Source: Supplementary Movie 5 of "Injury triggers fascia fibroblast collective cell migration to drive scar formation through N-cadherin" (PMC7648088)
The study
The authors follow fibroblasts of the subcutaneous fascia after injury, using live imaging of wounds in mice and of skin-fascia explants ("scar-like tissue in a dish", SCAD), and test what cell adhesion does in their behaviour.

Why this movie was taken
Fibroblast shapes vary too much for automated tracking of membrane labels, so a nuclear label was used. The sample is an untreated back-skin SCAD from a newborn En1Cre;R26LSL-H2B-mCherry mouse: a 2-mm full-thickness disc (epidermis, dermis, muscle, fascia) cultured fascia side up. Red marks nuclei of cells of the Engrailed-1 lineage (EPFs); other cells are unlabelled. The paper does not say what green shows here. Single panel, top view, multiphoton z-stacks every 15 min. The description says 72 to 96 h of culture; the printed clock runs from 0:00:00 to 13:45:00 (h:min:s). A scale bar is drawn but its length is not stated for the movie.

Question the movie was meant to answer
How, if at all, do the positions and distribution of EPF nuclei across the explant change over this period?

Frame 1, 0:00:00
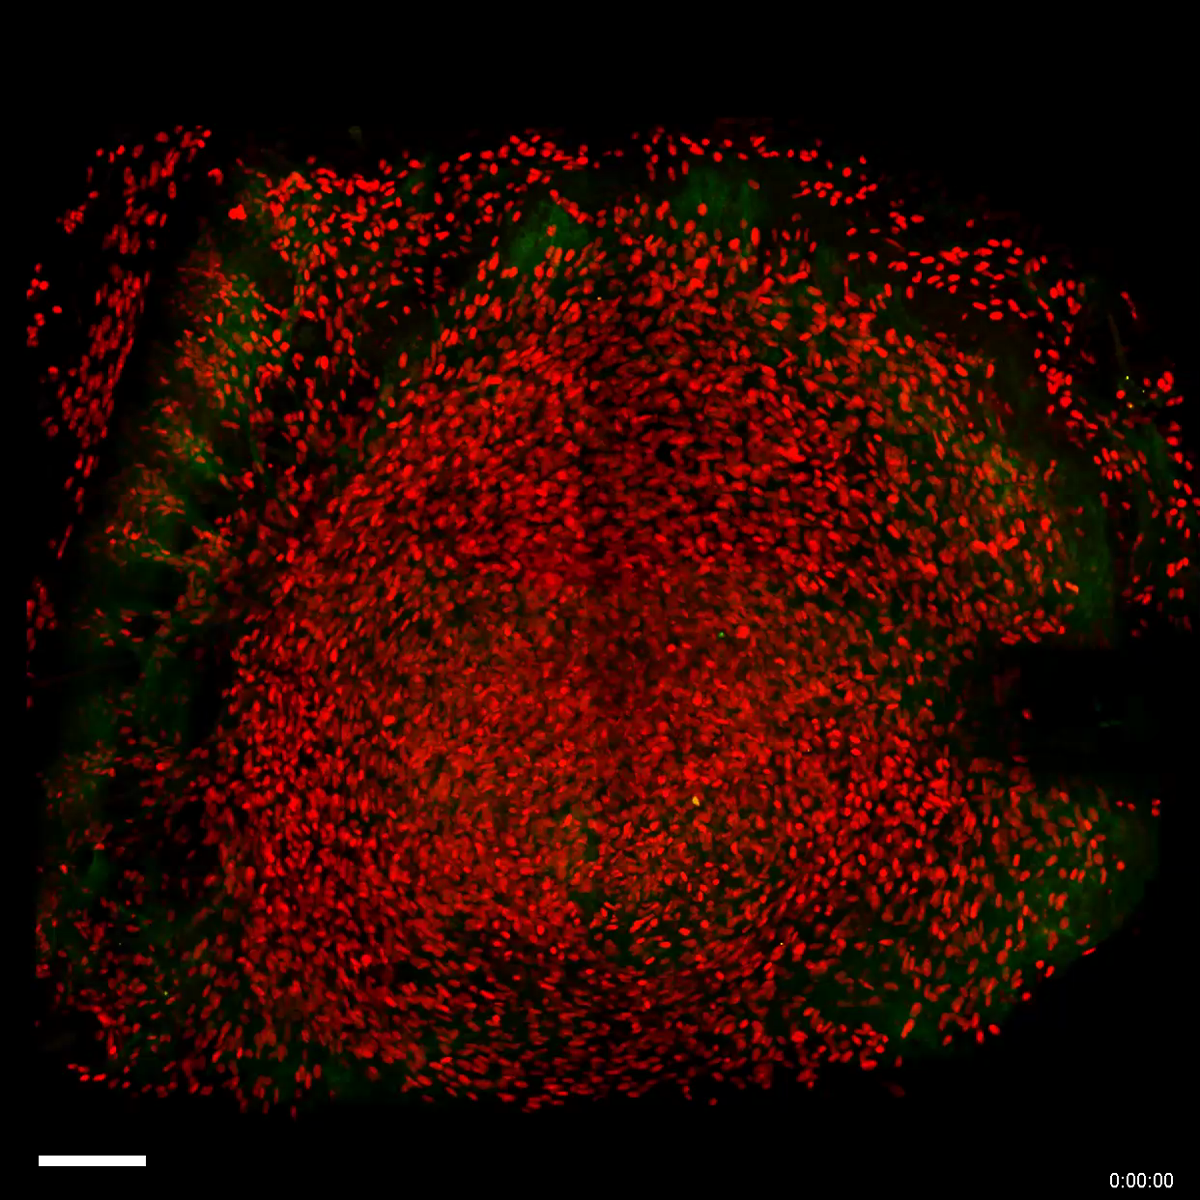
The explant is a disc of newborn back skin, cultured with its fascia facing up. Fascia is a loose connective sheet in which fibroblasts sit in collagen-rich matrix alongside vessels, nerves and immune cells. From other work, the Engrailed-1 lineage (EPFs) makes most of the scar in back skin, and after deep injury fascia fibroblasts move toward the wound, pulling matrix with them. Cutting the disc is itself an injury, so the explant serves as a wound model. H2B-mCherry sits in chromatin and gives each EPF one trackable point, but it hides cell outlines and contacts, as well as all unlabelled cells. The experiment asks whether EPFs stay put, scatter, or move together, which would bear on adhesion between them.

By the description, the explant has already had about three days in culture. EPFs form a crowded central mass, while the rim holds fewer cells, nearly cell-free gaps and detached-looking bands. Many nuclei are elongated, and neighbours often point the same way, especially along the lower margin and the upper-left strip, so these fibroblasts are probably stretched along shared matrix fibres or tension. The diffuse second signal around the rim could be matrix or autofluorescence. One frame cannot show whether the crowding arose by migration, contraction or original anatomy, and overlapping depths may exaggerate it.

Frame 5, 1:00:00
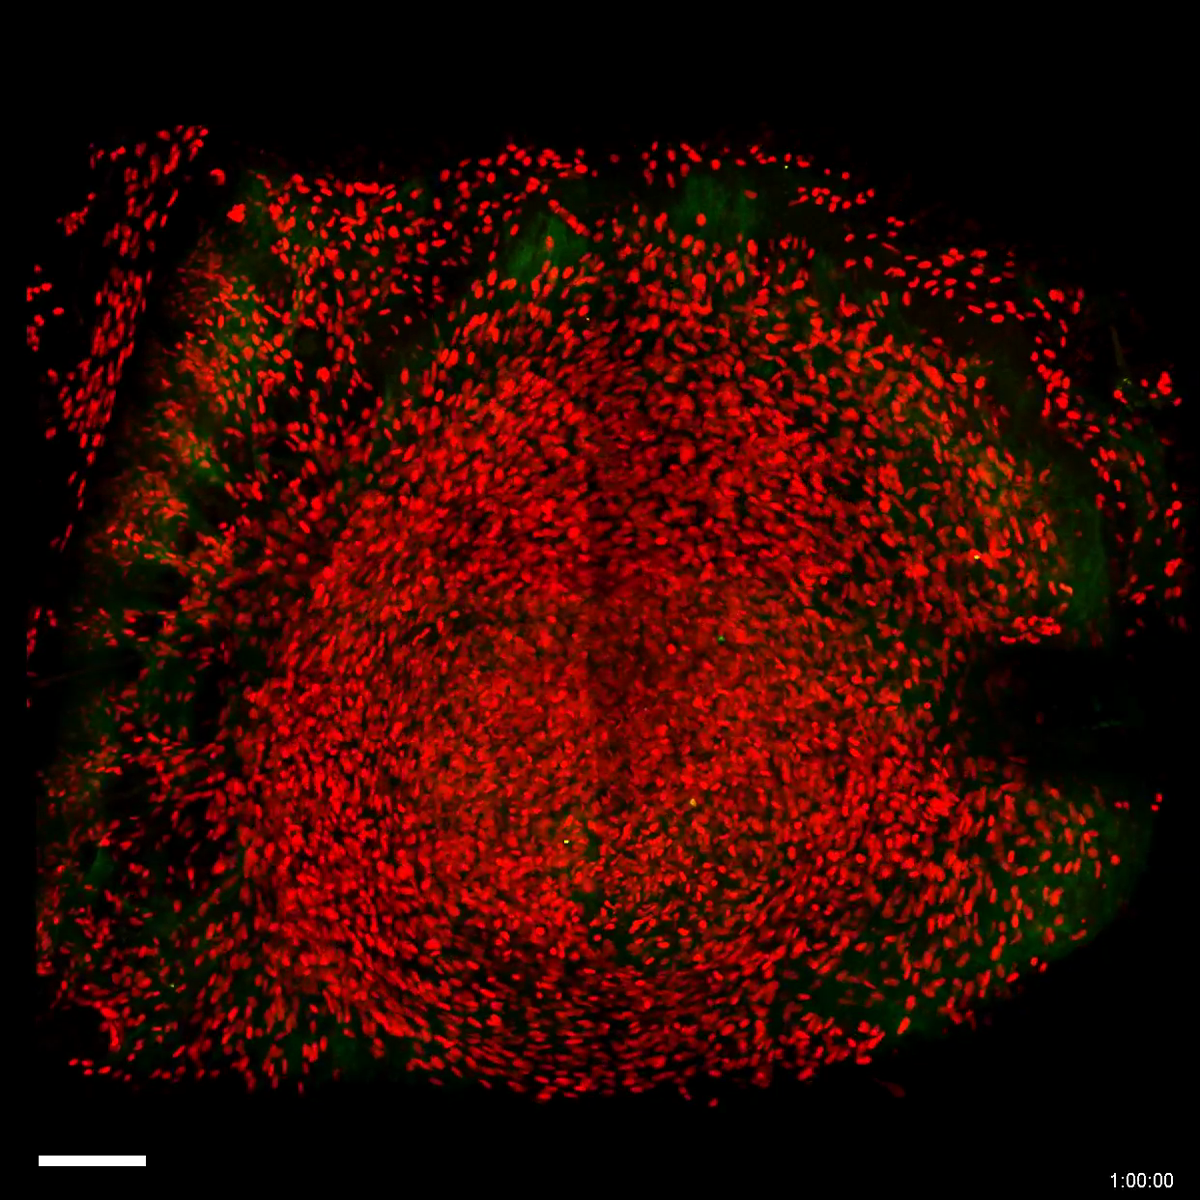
The EPFs at the edge of the crowded mass draw inward together, and they do so on several sides at once. On the left flank, the lower-left streams and the upper flank, nuclei move about one and a half to two nuclear lengths toward the centre within the hour, in small steps, while the upper-right flank and bottom lobe shift by less than one. The outer ring of the mass loses about a tenth of its area as its cells pack together, but the middle hardly changes. Neighbouring nuclei largely keep their order instead of scattering, while the outer upper-left strip and much of the right rim barely move, so drift of the whole sample does not explain the shift.

Coherent displacement suggests that these fibroblasts are mechanically coupled, either through cell-cell adhesion or through shared matrix they are pulling on. Packing that starts at the edge would fit margin cells pulling hardest or being the least held back. H2B-mCherry cannot separate active crawling from being carried by contracting tissue. Division is an unlikely main cause, because the margin itself retreats within an hour. The mass also looks brighter, but a change in focal depth or tissue folding could contribute, so I would not read that as more cells.

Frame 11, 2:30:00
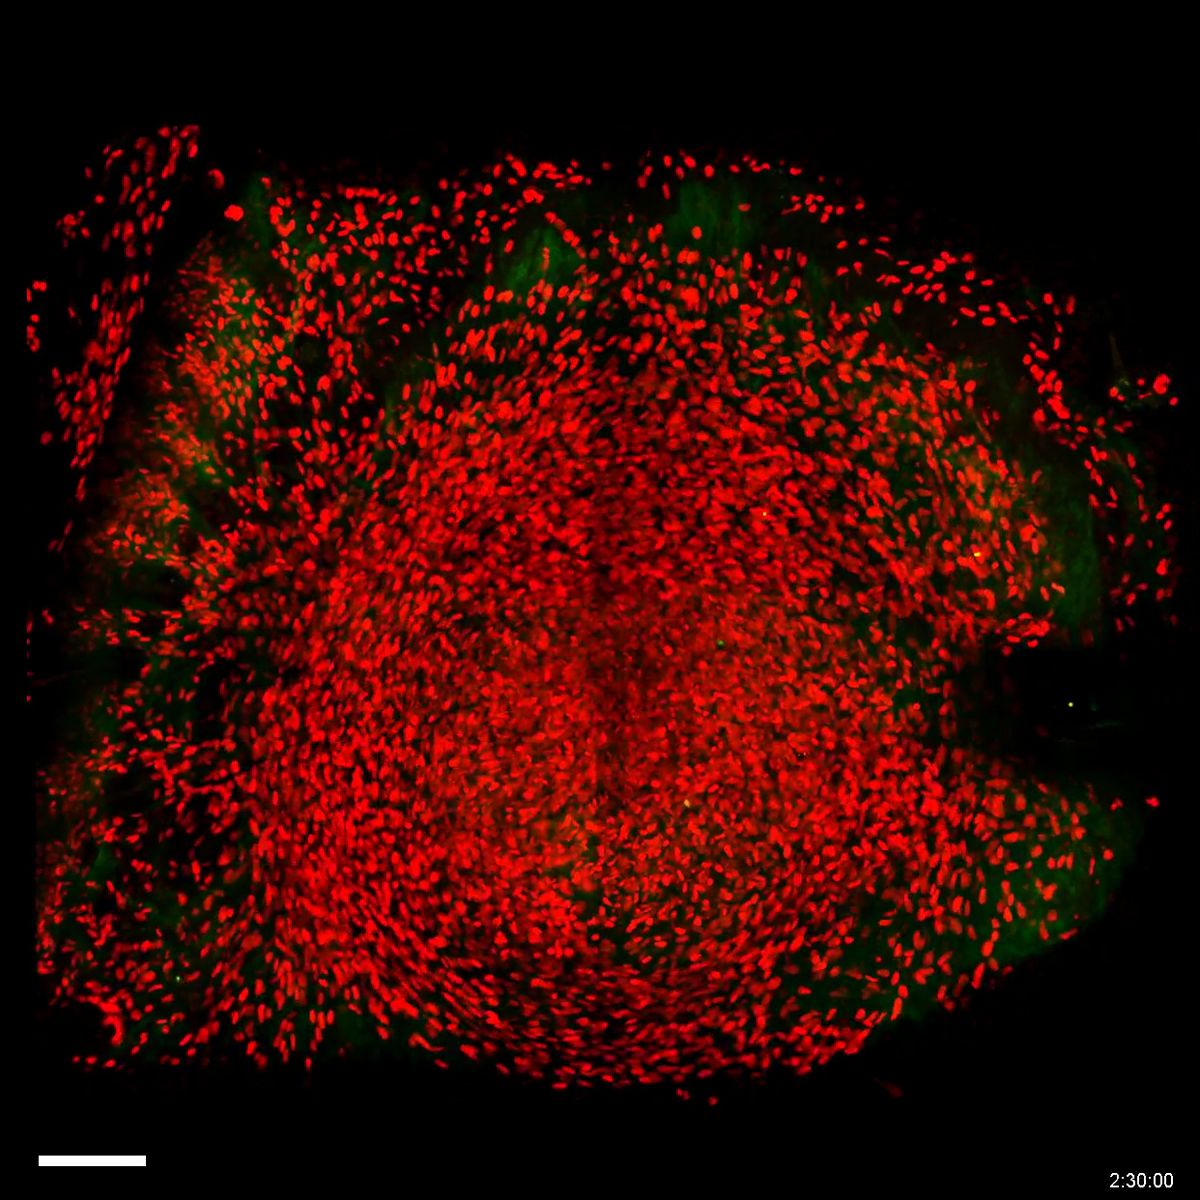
The EPFs keep converging from all sides, though more slowly than in the first hour. The left flank, lower-left streams and upper flank each move another one to two nuclear lengths toward the centre over 90 minutes, the upper-right flank about one, and the lower-right lobe somewhat less. Compaction is still concentrated in the outer ring of the mass, and the middle packs only slightly. Cells nearer the rim follow by about half a nuclear length or a little more, so the zone between them and the mass thins into a wider, sparsely populated belt. The displacement accumulates gradually, without a sudden snap, which fits sustained pulling or slow collective migration better than elastic recoil.

Neighbours still largely keep their relative positions, supporting mechanical coupling. The diffuse second-signal patches near the upper rim also move toward the mass, by roughly half the distance of the EPFs beside it. Movement therefore fades with distance: the EPF layer is probably dragging and stretching the tissue between itself and a more firmly held rim, not sliding freely over it. The darker midline band is probably an image-tile seam, not a cell-poor zone.

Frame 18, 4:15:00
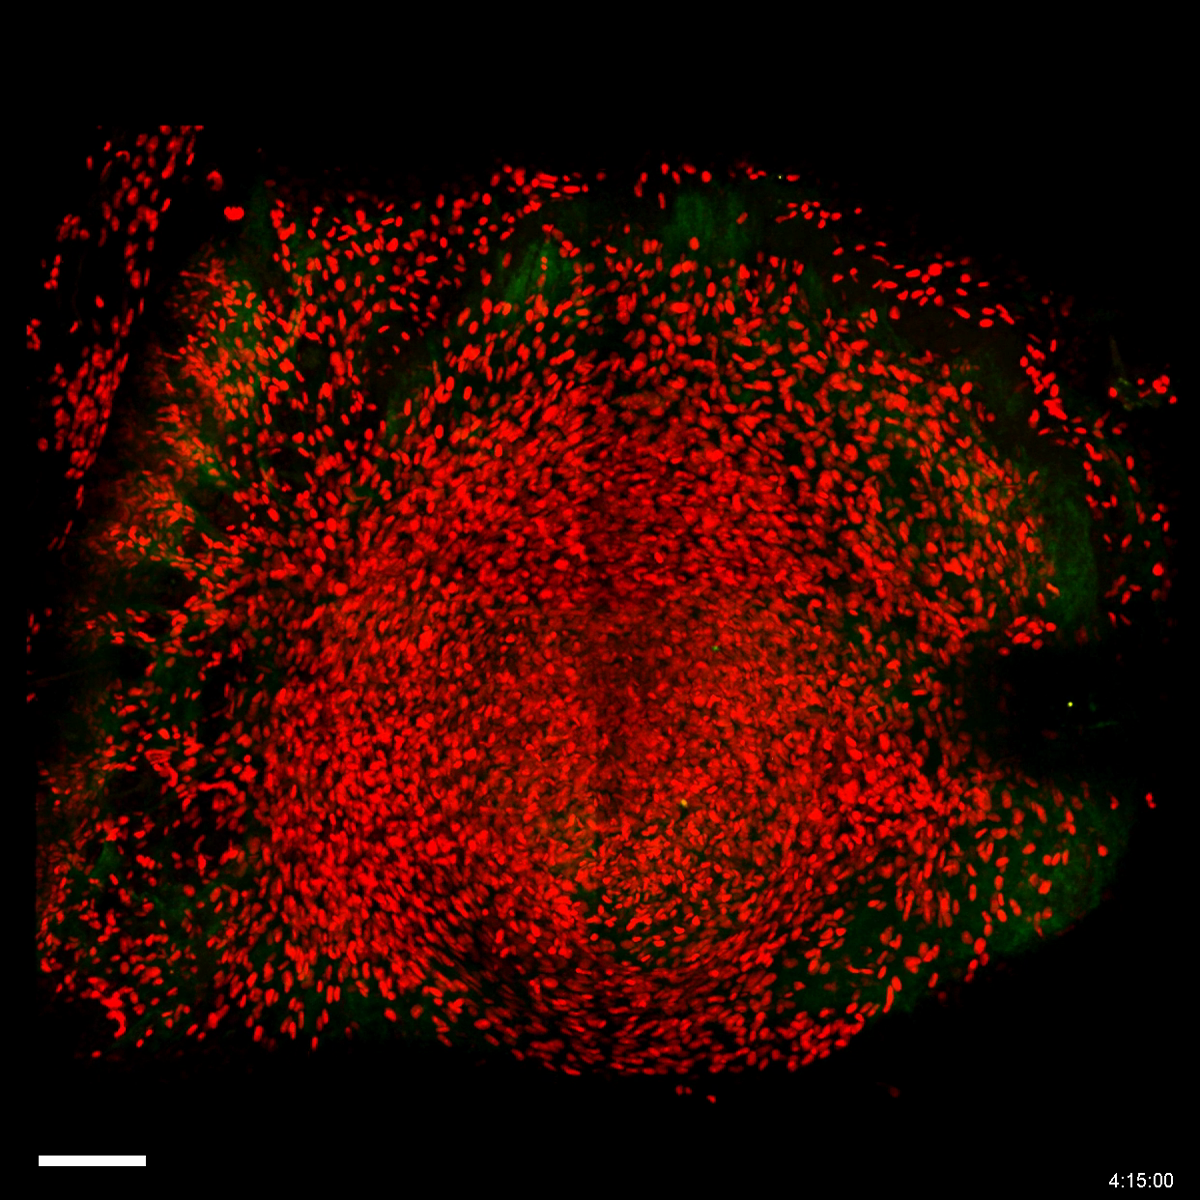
The EPFs go on converging, and compaction now spreads from the edge into the population. The upper and left flanks withdraw by about another one and a half to two nuclear lengths, and the lower-left streams shift about two nuclear lengths up toward the mass while still aligned. The outer ring still packs most, but cells nearer the middle now draw closer too. Nuclei in the outer upper-left strip and along the right rim stay almost in place, so the sparse belt between rim and mass widens again.

Between the lower-left mass and the bottom lobe, a band of nuclei grows dimmer, with elongated cells lying along it. The tissue there is not thinning sideways: its neighbours approach from either side, so the band narrows by about a quarter in one direction while lengthening only slightly in the other. Because the lower-left streams advance faster than the bottom lobe, the layer is probably being squeezed between them and buckling, so that nuclei sink out of clear view; the projection cannot show the depth directly. Coupling looks regional: streams move as units, but the sheet does not contract evenly.

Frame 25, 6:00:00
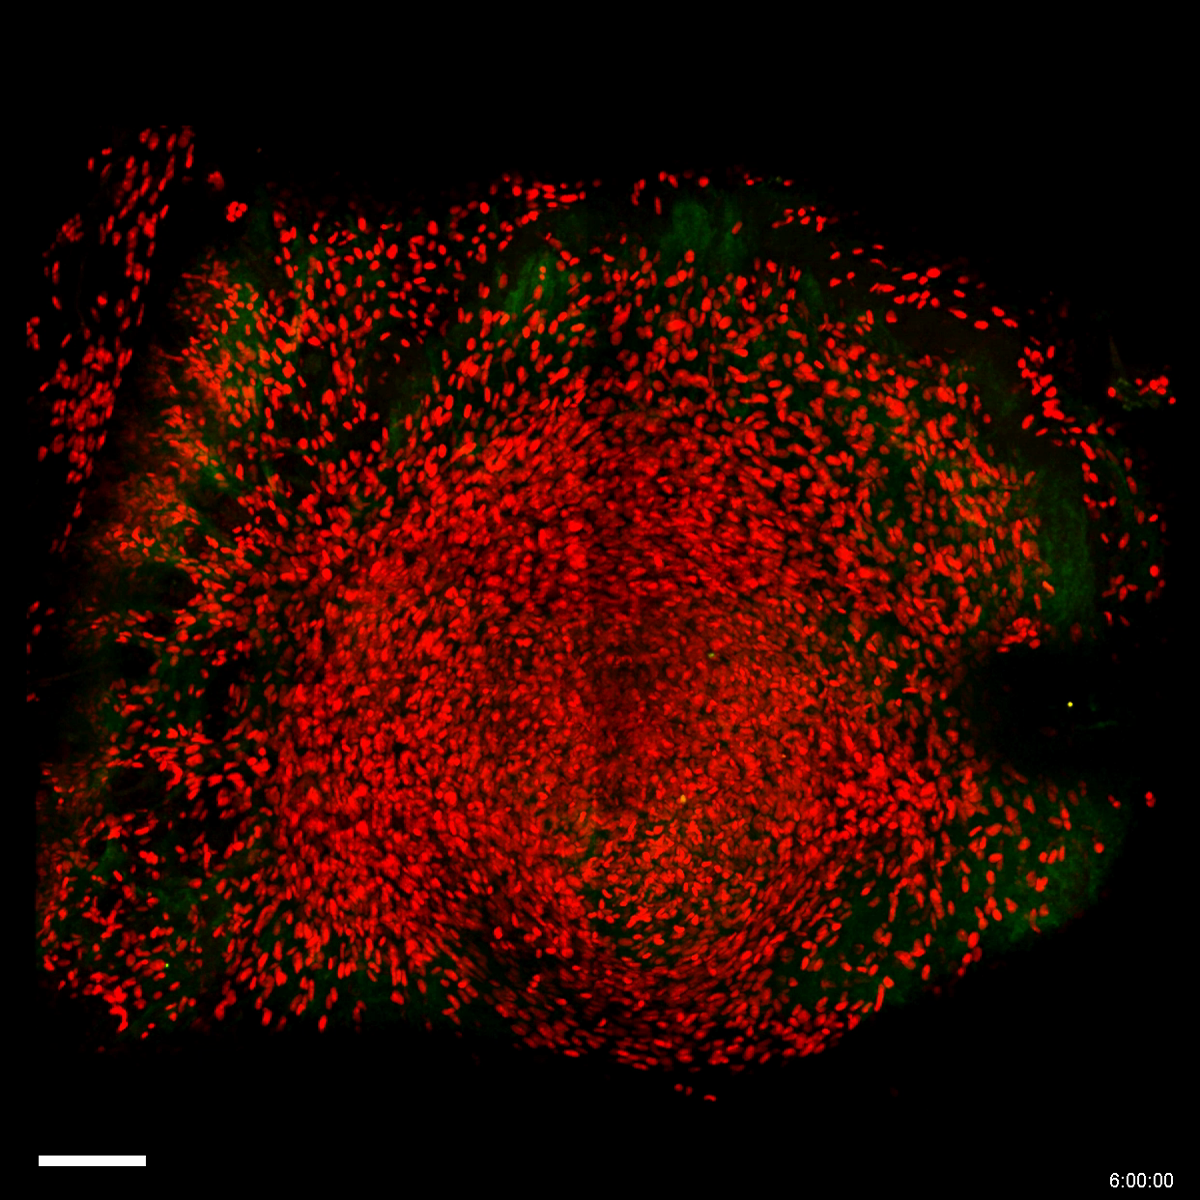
The EPFs keep converging, and the middle of the mass now packs about as fast as its outer ring. Over 105 minutes the left and upper flanks draw in by about one and a half nuclear lengths and the lower-left streams by about two. Small groups in the sparse left belt trail after them, keeping their grouping: those next to the mass move about one nuclear length, those farther out less than half, at the slow pace they have shown from the start. Some nuclei along the upper rim also edge inward. Near the convergence focus, a small bright speck hardly moves, as does the outer upper-left strip, so the flanks are approaching a nearly still centre rather than the whole explant drifting.

Movement that fades with distance across the sparse belt suggests that pull is transmitted through matrix or through cell processes that a nuclear label cannot show; independent crawling toward a shared cue remains possible. The lower-left streams still point toward the mass, as expected if they lie along the line of tension. The dim band beside the bottom lobe persists without a clear tear and goes on narrowing, so the layer is probably folding there while staying connected.

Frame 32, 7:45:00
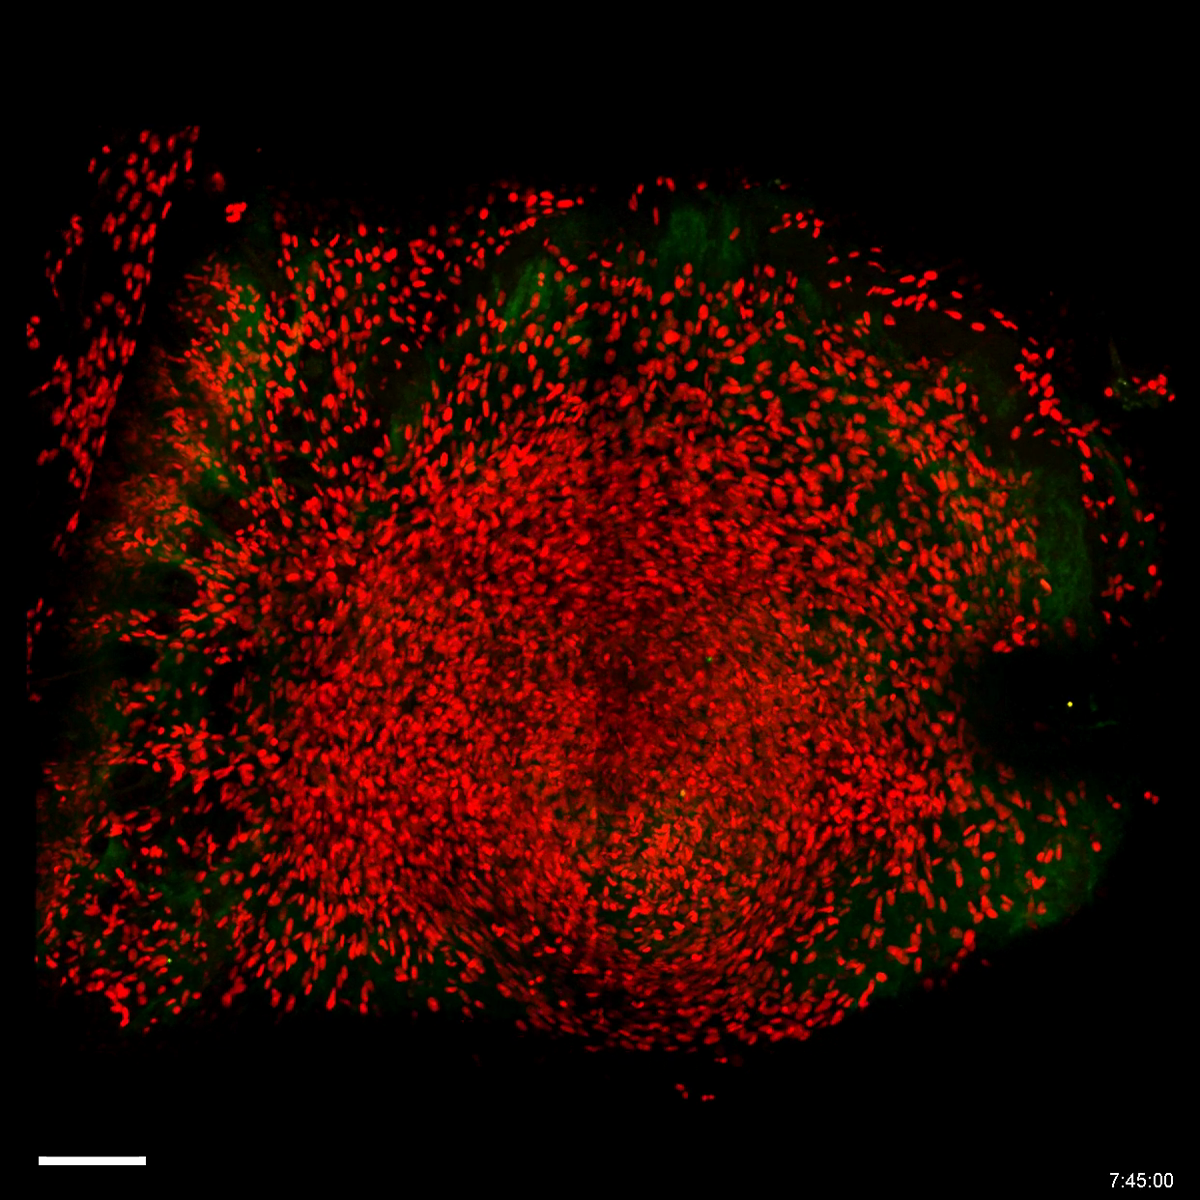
The EPFs keep converging at a steady pace, and the bottom lobe now joins fully. Its right side, nearly still until now, moves about one nuclear length toward the centre, its left side does the same, and the lower-left streams draw up by nearly two, with nuclei holding their alignment. The left flank withdraws by about one and a half nuclear lengths, while the upper flank slows to about one. Around the lower part of the core, elongated nuclei lie in curved rows, while those inside are shorter and more variably oriented. This fits a tensed ring compacting cells within it, though such curved rows could also reflect a fold or dome.

The interior is compacting too: two bright specks on opposite sides of the focus come closer by roughly two-thirds of a nuclear length, and the middle now packs faster than the outer ring. The dim band beside the bottom lobe no longer widens, and the lower-left streams encroach on it, which argues against a progressing tear and suggests that the regions are merging or folding together. The outer upper-left strip still barely moves, so it is probably separate from, or weakly coupled to, the contracting layer.

